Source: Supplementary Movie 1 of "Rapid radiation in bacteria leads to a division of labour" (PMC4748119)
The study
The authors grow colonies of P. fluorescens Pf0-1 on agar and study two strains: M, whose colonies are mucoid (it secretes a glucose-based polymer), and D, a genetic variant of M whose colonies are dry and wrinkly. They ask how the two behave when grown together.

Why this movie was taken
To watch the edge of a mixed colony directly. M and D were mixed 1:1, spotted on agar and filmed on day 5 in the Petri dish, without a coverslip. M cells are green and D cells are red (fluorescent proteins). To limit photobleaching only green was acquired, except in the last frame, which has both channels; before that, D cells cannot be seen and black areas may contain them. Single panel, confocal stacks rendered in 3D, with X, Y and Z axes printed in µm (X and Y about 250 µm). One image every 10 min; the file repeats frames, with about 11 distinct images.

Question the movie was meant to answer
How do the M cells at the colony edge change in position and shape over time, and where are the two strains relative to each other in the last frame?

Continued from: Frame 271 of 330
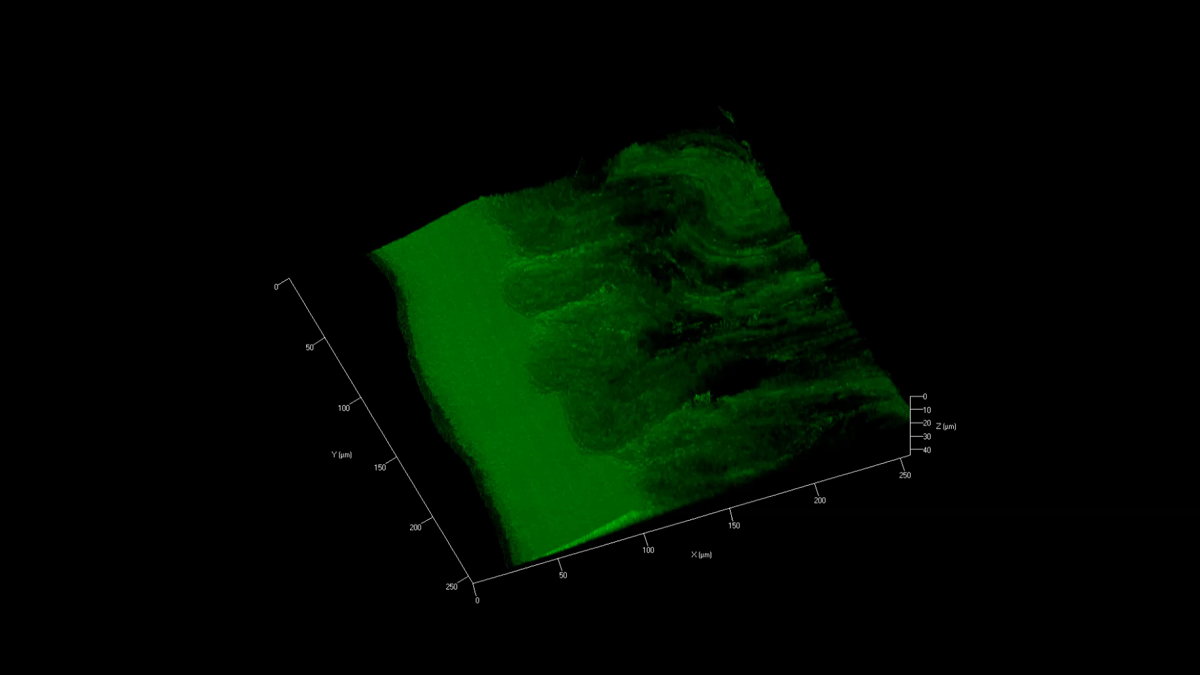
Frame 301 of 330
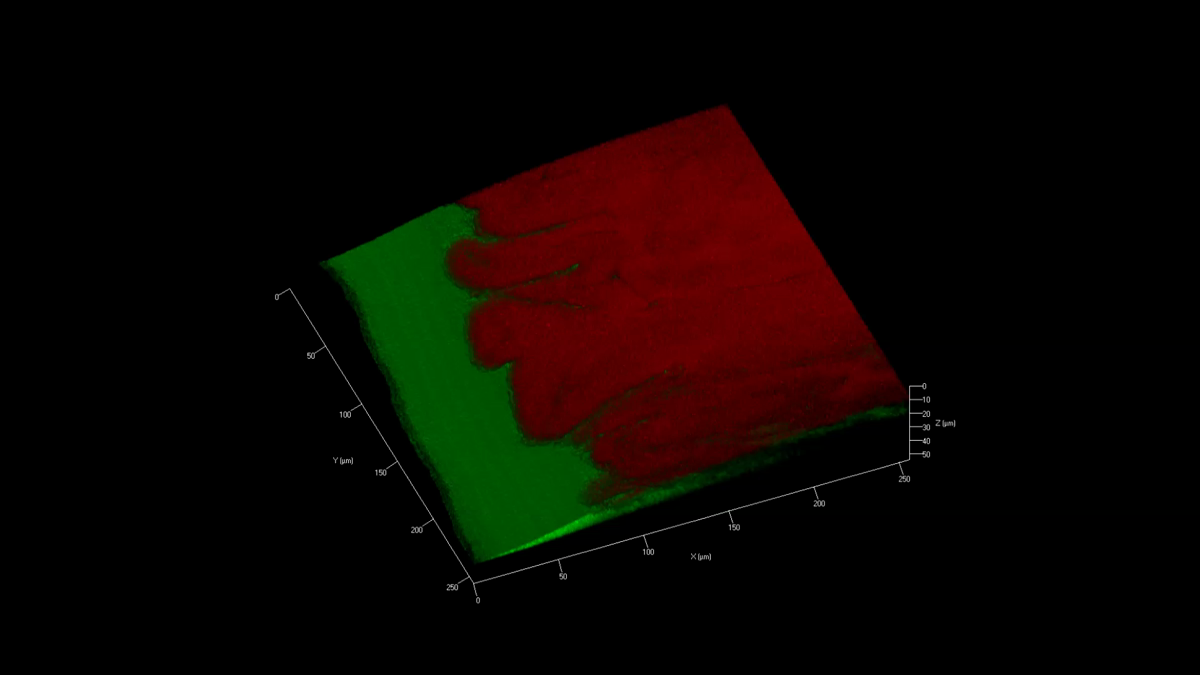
The D cells finally show themselves, and they sit directly behind the M belt. D fills the rounded lobes and nearly the whole surface inward, with a sharp boundary and no detectable D ahead of M. This confirms the earlier guess that D occupies the lobes.

M holds the edge, and narrow M seams remain between D lobes. The dim M floor of the hollows and the wavy M strands are now hidden by D, and a thin M layer shows beneath D along the high-Y cut face. The hollows were therefore places where D lies over M, and many of the slow deep strands probably run underneath it.

The front gains up to about 30 µm at its low-Y end and reaches the field limit at high Y. The lobes also sit farther out, but their outline is now drawn by D's upper surface rather than by the M floor, and the volume is deeper, so this step cannot be compared exactly with earlier ones. Probably M's polymer lubricates the margin while a cohesive D mass pushes from behind, a possible division of labour; related work finds that neither type spreads alone (PMC9600634). One two-strain frame shows the arrangement, but cannot prove who pushes.

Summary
In this mixed colony, M and D cells occupy separate regions at the spreading edge. At 0 min (frame 1), M cells already form a dense belt with a thin margin. Over about 100 min, the belt travels roughly 165 µm outward at its low-Y end and at least 200 µm at high Y, about 2 µm per minute, while narrowing only slightly. Division at the rim alone cannot explain this: cells are carried by pressure from behind. Swelling of M's polymer and growth deeper in the colony could supply it, though neither is shown directly; in Vibrio cholerae, matrix osmotic pressure does swell colonies outward (PMC5569112). By about 30 min (frame 91), rounded M-poor lobes trail the belt. By 60–90 min (frames 181–271), M tongues lengthen, and deep M strands curve, fold and move at only about half the edge's pace. At about 100 min (frame 301), D cells prove to fill the lobes and cover the surface behind, leaving narrow M seams between lobes and M beneath D at the cut face. Probably M supplies a wet, spreading margin and D a cohesive mass; who pushes whom remains unproven.

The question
The M cells move outward as one continuous belt, steadily from frame 1 to frame 301. The belt keeps a smooth, slightly uneven front, whereas its inner border is scalloped and its tongues stretch between lobes. In frame 301, M occupies the outer edge; D lies directly behind and largely above M, in rounded lobes with sharp borders, with no detectable D ahead. The movie answers the position and shape questions clearly. The differing speeds within single images show real flow, although a small uniform drift could still bias the absolute speed. It answers the strain arrangement clearly for one time point only. D's movement is inferred from the M-poor lobes, and the driving force is not answered.

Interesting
First, M lies beneath D at the high-Y cut face. M may form a slippery underlayer over which D moves outward. I am fairly sure of the layering there, unsure of its function. In the companion movie of the area behind the edge, M strands under D slow from about 40 µm to under 20 µm per 20 min and then nearly stop, which suggests an M layer left behind rather than one that carries D. Vertical sections, a polymer stain, a polymer-deficient M and continuous D imaging would test it.

Second, cells near the edge outrun deeper ones: per 10 min, front and lobe tips gain about 16–20 µm, M clusters in the tongues 11–14 µm, and the deepest M strands 6–11 µm. The colony stretches as it flows. I am confident of the gradient, since it repeats over several intervals, but not of its cause; drag on the agar is one candidate. Tracking embedded beads against beads fixed in the agar would map strain and exclude drift.

Third, D keeps smooth, rounded lobes while M strands fold beneath and behind them. This could reflect stronger D–D adhesion, a flow instability between materials of different stiffness, or lobes that are single D lineages. The shapes are clear, the cause a guess. Two differently labelled D populations would test lineage; adhesion mutants and rheology would test mechanics.

